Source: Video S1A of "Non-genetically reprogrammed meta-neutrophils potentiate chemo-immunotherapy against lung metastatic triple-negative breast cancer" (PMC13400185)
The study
The authors treat isolated neutrophils with interferon gamma for 12 h ("ultra-NEs"), and in other experiments also load them with the drug Abraxane, and test how they act on triple-negative breast cancer cells in culture and in mice.

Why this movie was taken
It is part of a direct cytotoxicity assay. Mouse 4T1 breast cancer cells expressing mCherry (red) were plated, and 12 h later neutrophils were added at 20 per tumour cell. The neutrophils carry no stated fluorescent label, so they are visible only in bright field (grey). By file order this is the well with untreated neutrophils; the companion video has ultra-NEs. The frames do not name the treatment, so this is not certain. Whether the neutrophils are human or mouse is also unclear. Single panel, mCherry over bright field, Cytation 1 imager. The printed clock runs from 0 to 24, taken as hours. Methods state one image every 10 min, but 291 frames over 24 h suggests about 5 min per frame. Scale bar 100 µm.

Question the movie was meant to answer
What happens, if anything, to the tumour cells during 24 h with these neutrophils?

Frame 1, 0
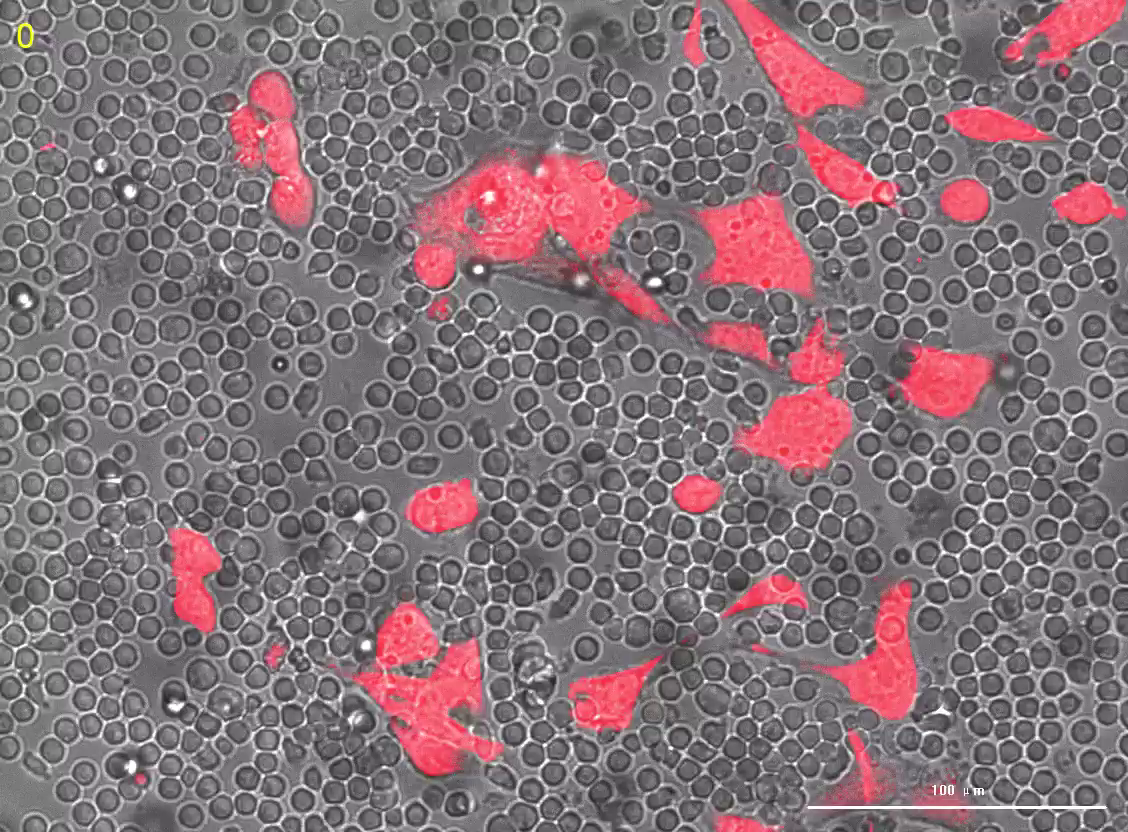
Two cell populations share this well. The 4T1 tumour cells fill themselves with mCherry, which outlines each cell body and, as long as it is retained, suggests an intact plasma membrane. The unlabelled cells, roughly 8-10 µm across and settled as a near-continuous single layer around them, are presumably the added neutrophils.

In other systems, neutrophils that sense chemoattractants or adhesive ligands polarise and crawl. They can injure tumour cells on contact through oxidants, granule proteases or by nibbling membrane, but they can also be neutral or even support growth. They are short-lived, often dying within a day in culture. The assay asks whether these neutrophils, probably untreated, stop the tumour cells from spreading, dividing and surviving.

At the start, most tumour cells are attached and viable-looking: many are spread, angular or spindle-shaped, with even mCherry and small dark vacuoles. A few are round, which could mean mitosis, weak attachment or early stress, and a few ragged cells and small mCherry-positive fragments show that some damage or debris already exists. Most neutrophils are round and unpolarised, packed into polygons where crowded. Many touch tumour cells, but at this density contact need not mean recognition. One frame cannot show movement or killing.

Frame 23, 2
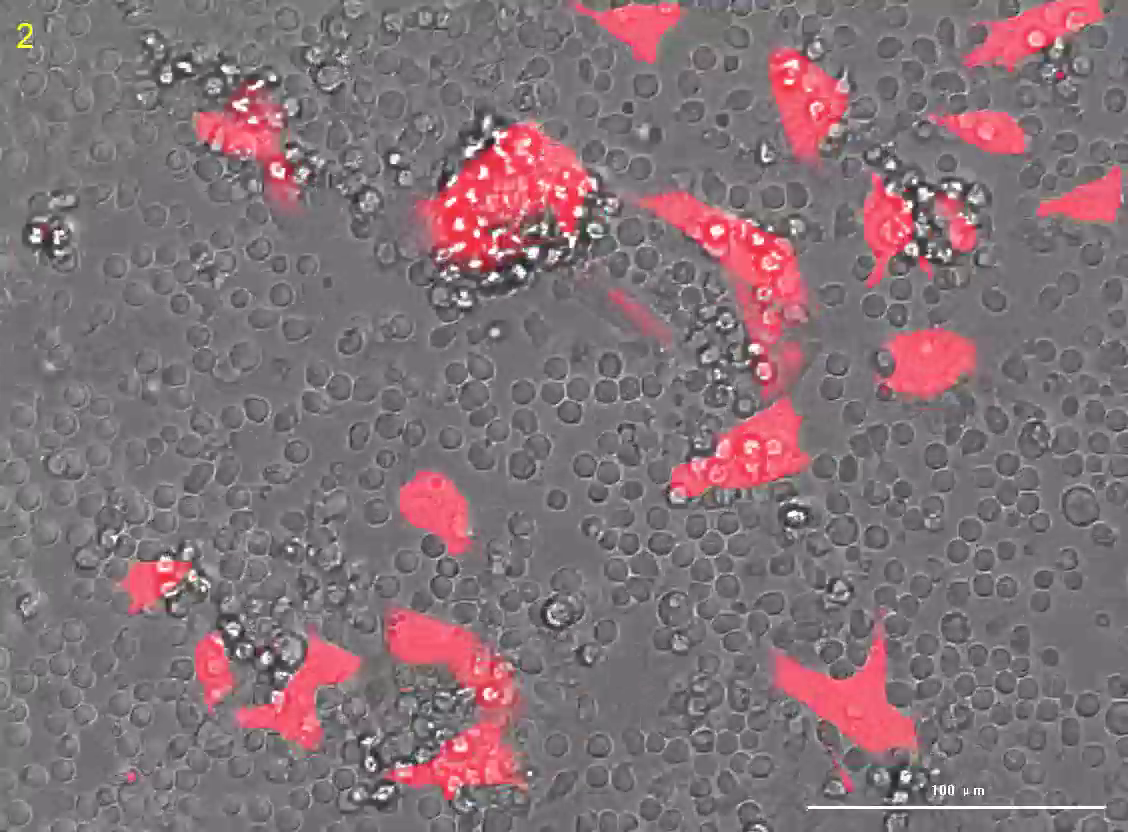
The neutrophils are now recruiting one another onto particular tumour cells. Small groups appear first at the large mCherry-positive mass, around a small patch that lacks mCherry, and at the lower-left tumour cluster, then grow and spread to more sites in the second hour. This resembles swarming, which in other systems is relayed by LTB4 (PMC10777075), though chemoattractant was not measured here. Passive clumping alone fits less well, because several tumour cells stay nearly bare and many neutrophils remain round and dispersed; their fainter outlines partly reflect a focus shift.

Damage may be one cue, but it is not clearly shown. The ragged cell in the curved chain spreads thin and dims as neutrophils gather on it, without breaking up or vanishing. The once-round cell near the right edge of the field becomes ringed. The large mass has compacted under its neutrophil coat, yet keeps its mCherry. Most other tumour cells also keep theirs and are still changing shape and moving, so heavy contact has not yet meant widespread lysis.

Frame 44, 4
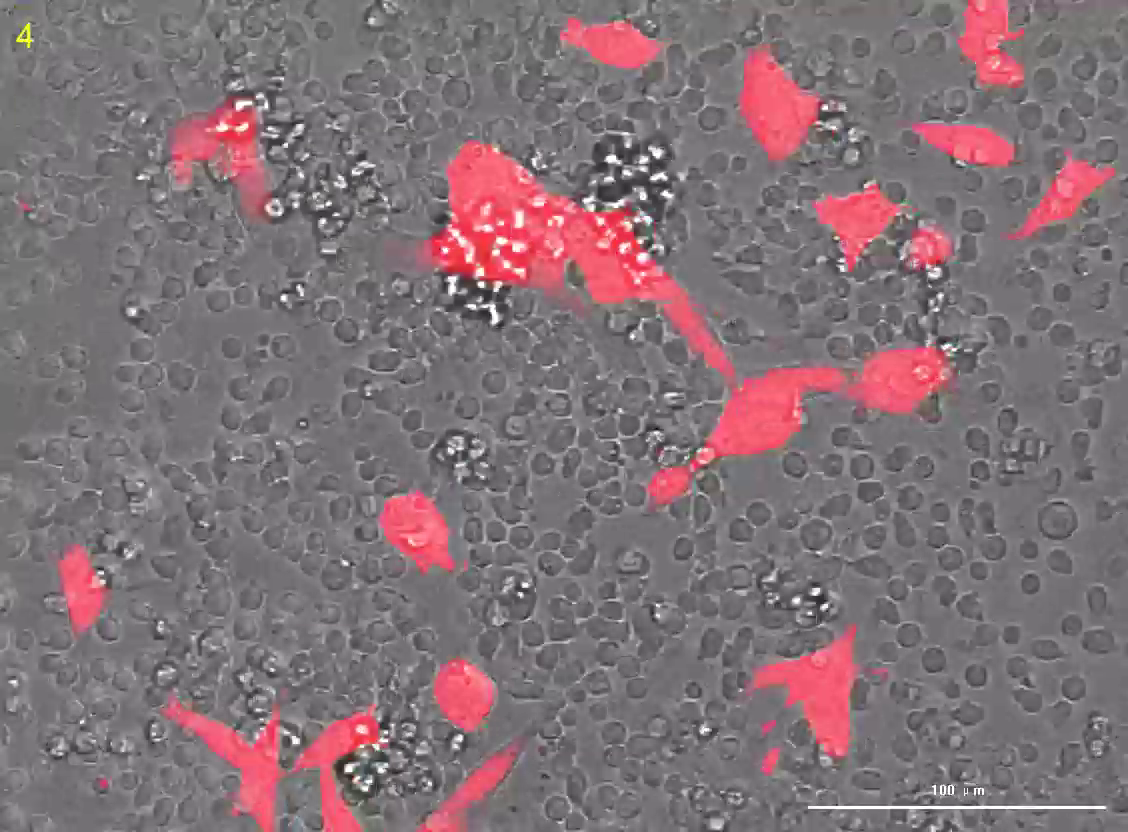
The neutrophil swarms are proving mobile and reversible. They thin out at some tumour cells while packing into tight clumps at others, chiefly beside the large mass. The tumour cell at the lower end of the curved chain carries a dense group for much of the interval, then is nearly bare by clock 4, still spread and mCherry-positive. Active crawling with local, fading cues fits this better than passive sticking. In other systems, swarms stop partly because neutrophils become desensitised to their own attractants; that is only a guess here.

The tumour cells mostly withstand contact, and one divides. The triangular cell at lower right draws into a smooth ball for roughly 20 minutes, then within about ten minutes becomes two mCherry-filled lobes on a narrow bridge, which re-spread side by side. This is best read as mitosis and cytokinesis, so neutrophils close by have not stopped its cell cycle.

The large mass pushes out a smooth, largely neutrophil-free lobe, so its earlier compaction was not a commitment to death. Neighbouring cells extend processes and link up with it into a chain, showing working adhesion and cytoskeleton. The ringed cell near the right edge remains round but keeps mCherry, so its earlier ringing did not mean prompt lysis.

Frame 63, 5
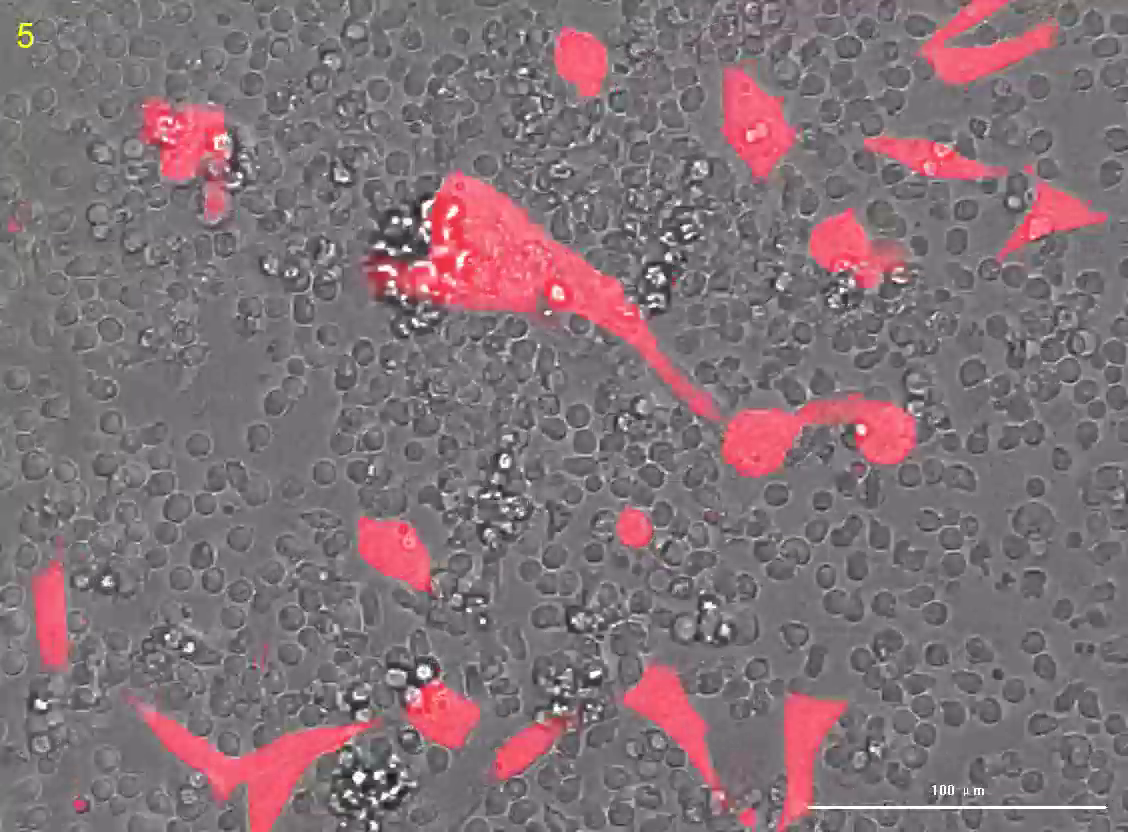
The neutrophils keep regrouping without stopping the tumour cells from moving. The dense swarm beside the large mass swells, lifts away and scatters, partly re-forms against it, then thins again, while the neutrophils on the mass gather at its far end. Such quick turnover suggests short-lived local cues.

The two daughters of the triangular cell at lower right, first spread together as an L, pull apart into separate, flat, mCherry-filled cells. They regained grip and moved within about two hours of cytokinesis, which shows a completed, healthy-looking division.

In the chain, the small lower knob pinches off, is briefly covered by neutrophils, then sits nearly bare with its mCherry retained, so it probably sealed as a small cell or fragment. The remaining two chain cells round up with few neutrophils around them, from mitosis or retraction. The ringed cell turns blurred and fainter beside its neighbour, which may be damage or defocus.

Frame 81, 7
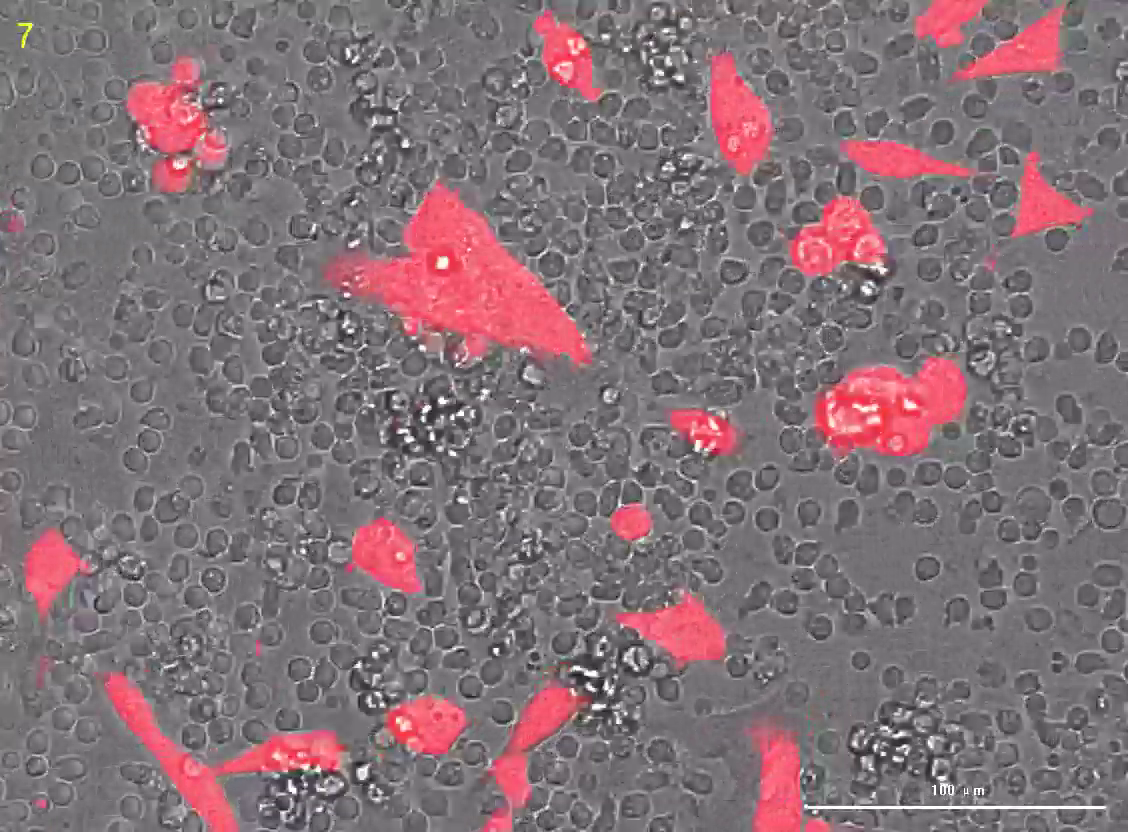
The neutrophils disengage from the large mass, and the tumour cells respond unevenly, with rounding, fragmentation and a probable division but no widespread loss of mCherry. The swarm beside the mass slides off, loosens and shrinks, and the mass spreads broad and smooth. A dense new swarm at lower right touches no bright tumour cell. It lies beside a very flat, almost mCherry-free cell, whose edges and neutrophil-free outline give it away, so that cell or a dying neutrophil could be the cue.

The mass first parts from the two-cell chain. Its tail re-extends, then its tip detaches as a small mCherry-positive body with neutrophils on it. Traction could have torn it loose; neutrophil damage is not shown.

The chain's right-hand cell, round for about 40 minutes, breaks into lobes within five minutes and settles as two smooth ones, probably by dividing. Its partner rounds, stretches briefly into two knobbly lobes, then gathers again beneath neutrophil-sized rings; blebbing or a failed division could do this. The upper-left cluster also becomes lobed, suggesting stress or blebbing. The ringed cell and its neighbour are again sharp and bright, as three lobes, so their earlier fading was probably defocus. Both lower-right daughters keep moving.

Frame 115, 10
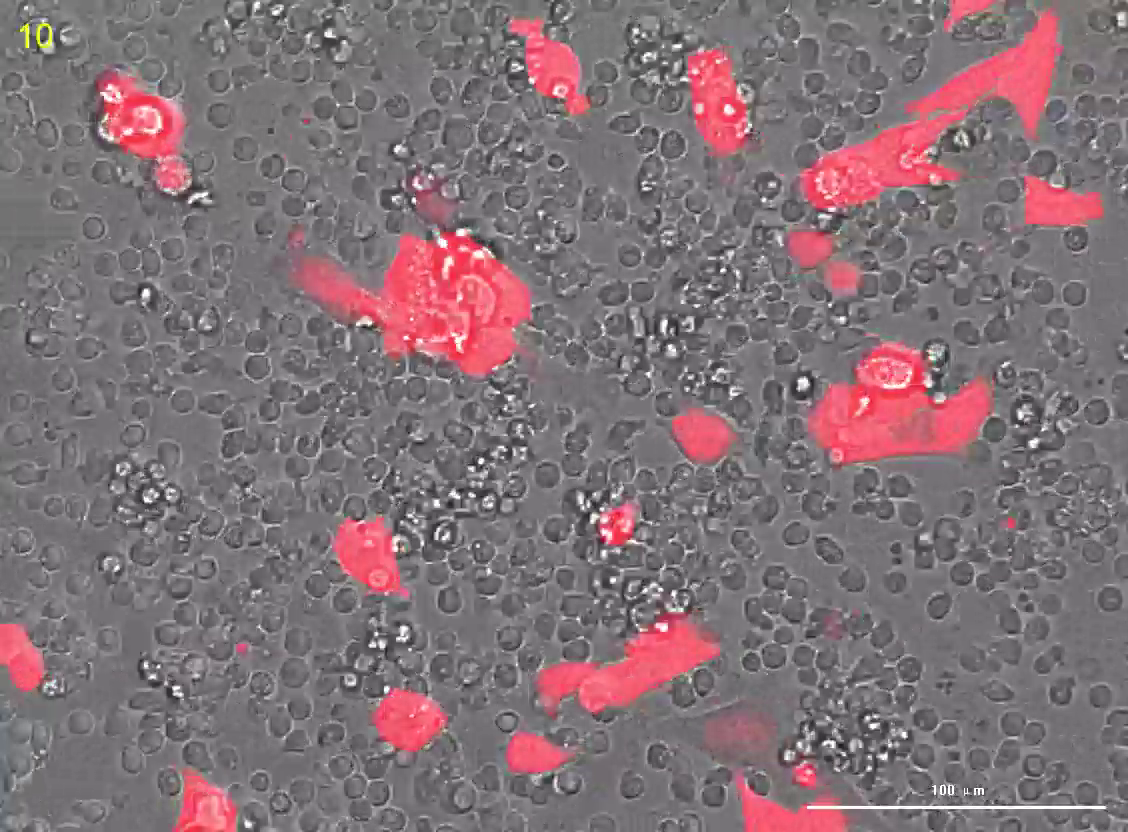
The tumour cells are recovering shape at some sites while contracting at others, so neutrophil contact still does not predict fate. The lumpy chain cells re-spread early into a broad, mCherry-filled sheet with one round, ringed cell left on top, so their lumpiness was not a commitment to death. The ringed cell and its neighbour leave behind two small mCherry-positive bodies, then press onto the adjacent spindle cell, where they remain rounded and weakly spread. The tip shed by the large mass loses its neutrophils yet keeps its mCherry.

The large mass contracts progressively, wrinkling under neutrophils, with a faint patch beside it. This could be contractile stress or early injury. A small round body, probably the pinched-off knob, stays smooth until late, then becomes ragged as neutrophils cover it; killing and clearance look alike here.

The lower-right swarm persists beside a small mCherry-positive fragment and the flat cell, whose interior now shows faint mCherry that slowly strengthens. A leaking cell should lose signal rather than gain it, so weak expression in thin cytoplasm fits better. A living, spread cell can therefore sit at a swarm's edge for hours.

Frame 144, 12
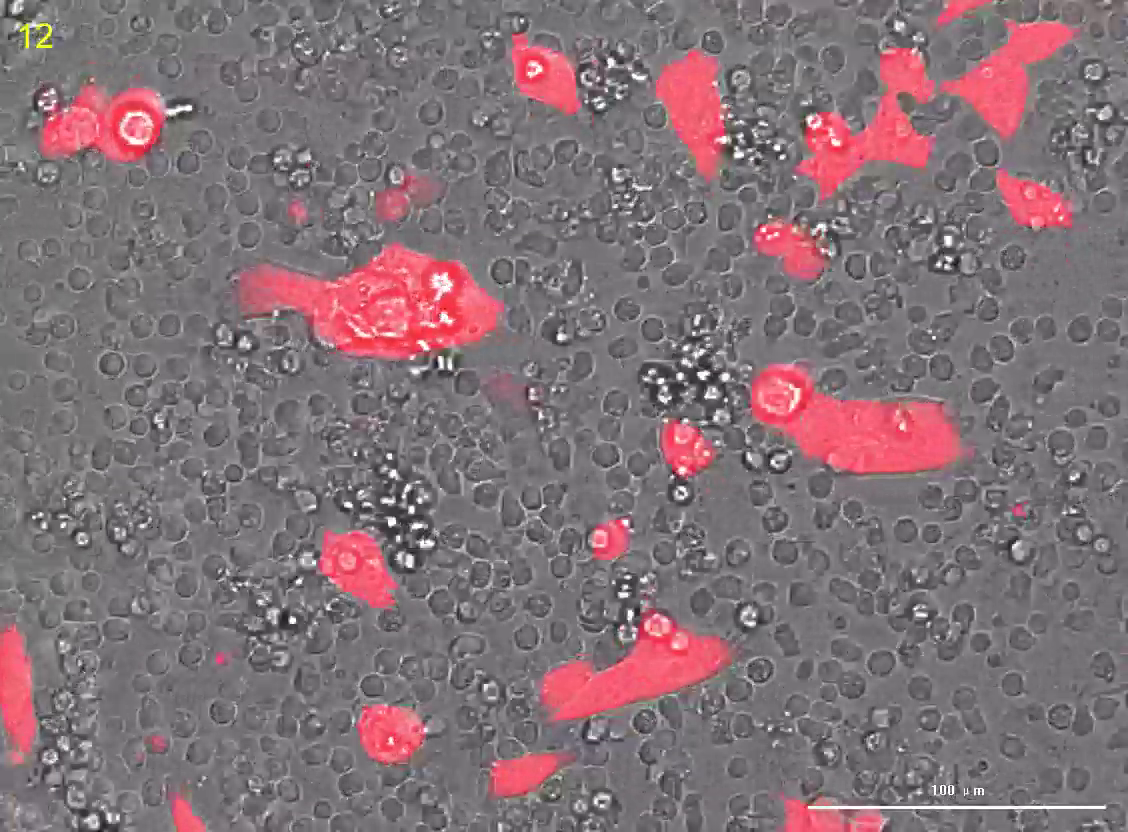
The tumour cells are still exchanging adhesion for rounding without widespread loss of mCherry, while the neutrophil swarms dissolve and re-form elsewhere. The round, ringed cell on the broad sheet detaches completely, stays round and mCherry-filled, then touches the sheet's end again. The sheet stays flat and smooth, so a weakly attached neighbour need not be a dying one. The formerly ringed pair pulls off the spindle cell, stretches down to its two shed bodies, then returns; both bodies remain fluorescent and end up pressed together.

The dim body above the large mass rounds, then separates into two lobes over about 20 minutes. This looks like the division of a living, weakly expressing cell rather than a leaking one.

The probable pinched-off knob loses its neutrophils and becomes smooth again, so its raggedness was probably neutrophil cover, not breakup.

At lower right the flat dim cell loses its mCherry patch and its outline together within about five minutes. So abrupt a loss of spread area suggests release of adhesion and recoil, though lysis or detachment is possible. The swarm re-forms beside the vacated place, then scatters. Late on, swarms form beside several cells, one of which becomes smaller and bumpier under contact. Possible injury therefore remains local, and its cause is unresolved.

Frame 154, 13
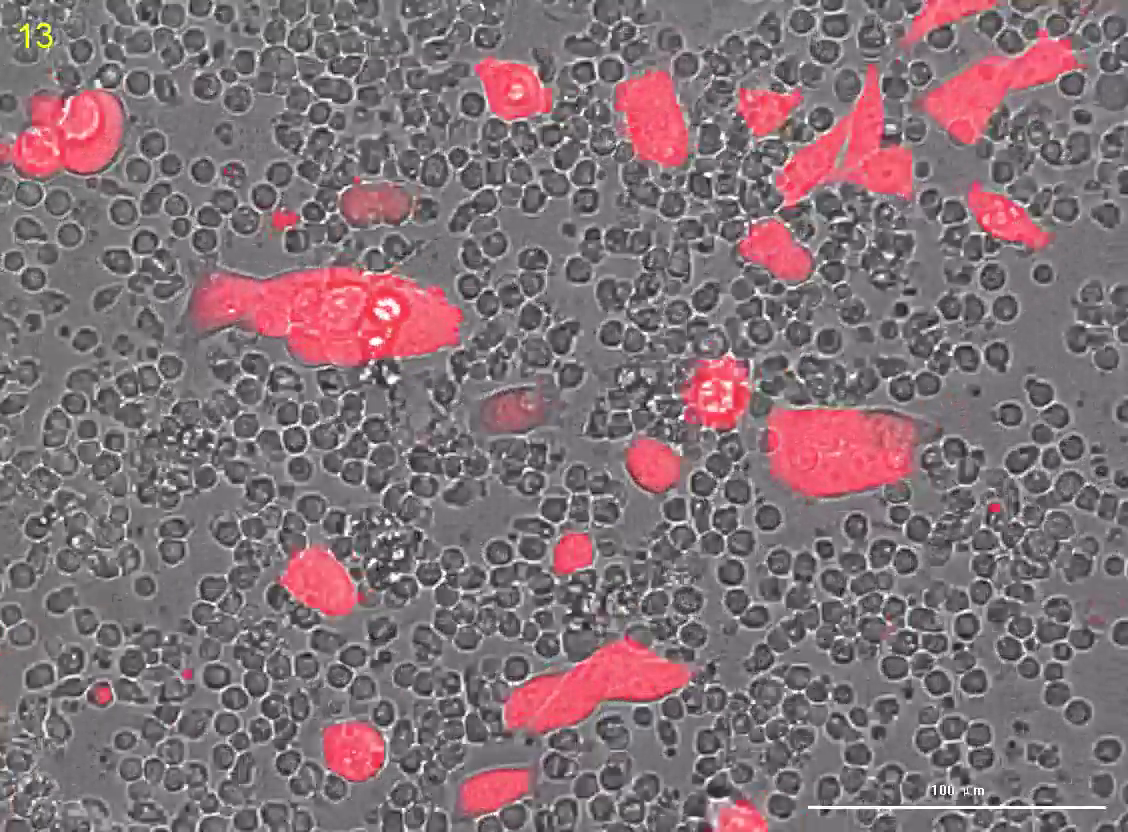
The neutrophil swarms are shrinking, and most tumour cells they had covered emerge with smooth, mCherry-filled bodies. The swarm beside the lower-left oval cell visibly draws in before a change of focus dulls the rest, so the dispersal is real but partly exaggerated. The small oval cell beside the central swarm loses its lumpiness as neutrophils leave, so the possible injury noted earlier was largely reversible, or just neutrophil cover. The large mass also smooths and lengthens, so its contraction was not the start of death. In the upper-right cluster, a rounded cell separates and flattens into a triangle, while its neighbours resolve into spindle cells with a cleft between them, showing working adhesion.

The round, ringed cell parts from the broad sheet again and develops a knobbly rim next to neutrophils. Blebbing from stress is likely, but early re-spreading or neutrophil indentation is possible; its retained mCherry argues against lysis so far. The sheet shortens, and its far end dims, through thinning or local damage.

The two lobes of the dim body above the mass draw back into one oblong body, so its cleavage may have reversed, or its daughters stay tightly joined. A second dim body below the mass is now sharply outlined and is probably another weak expresser.

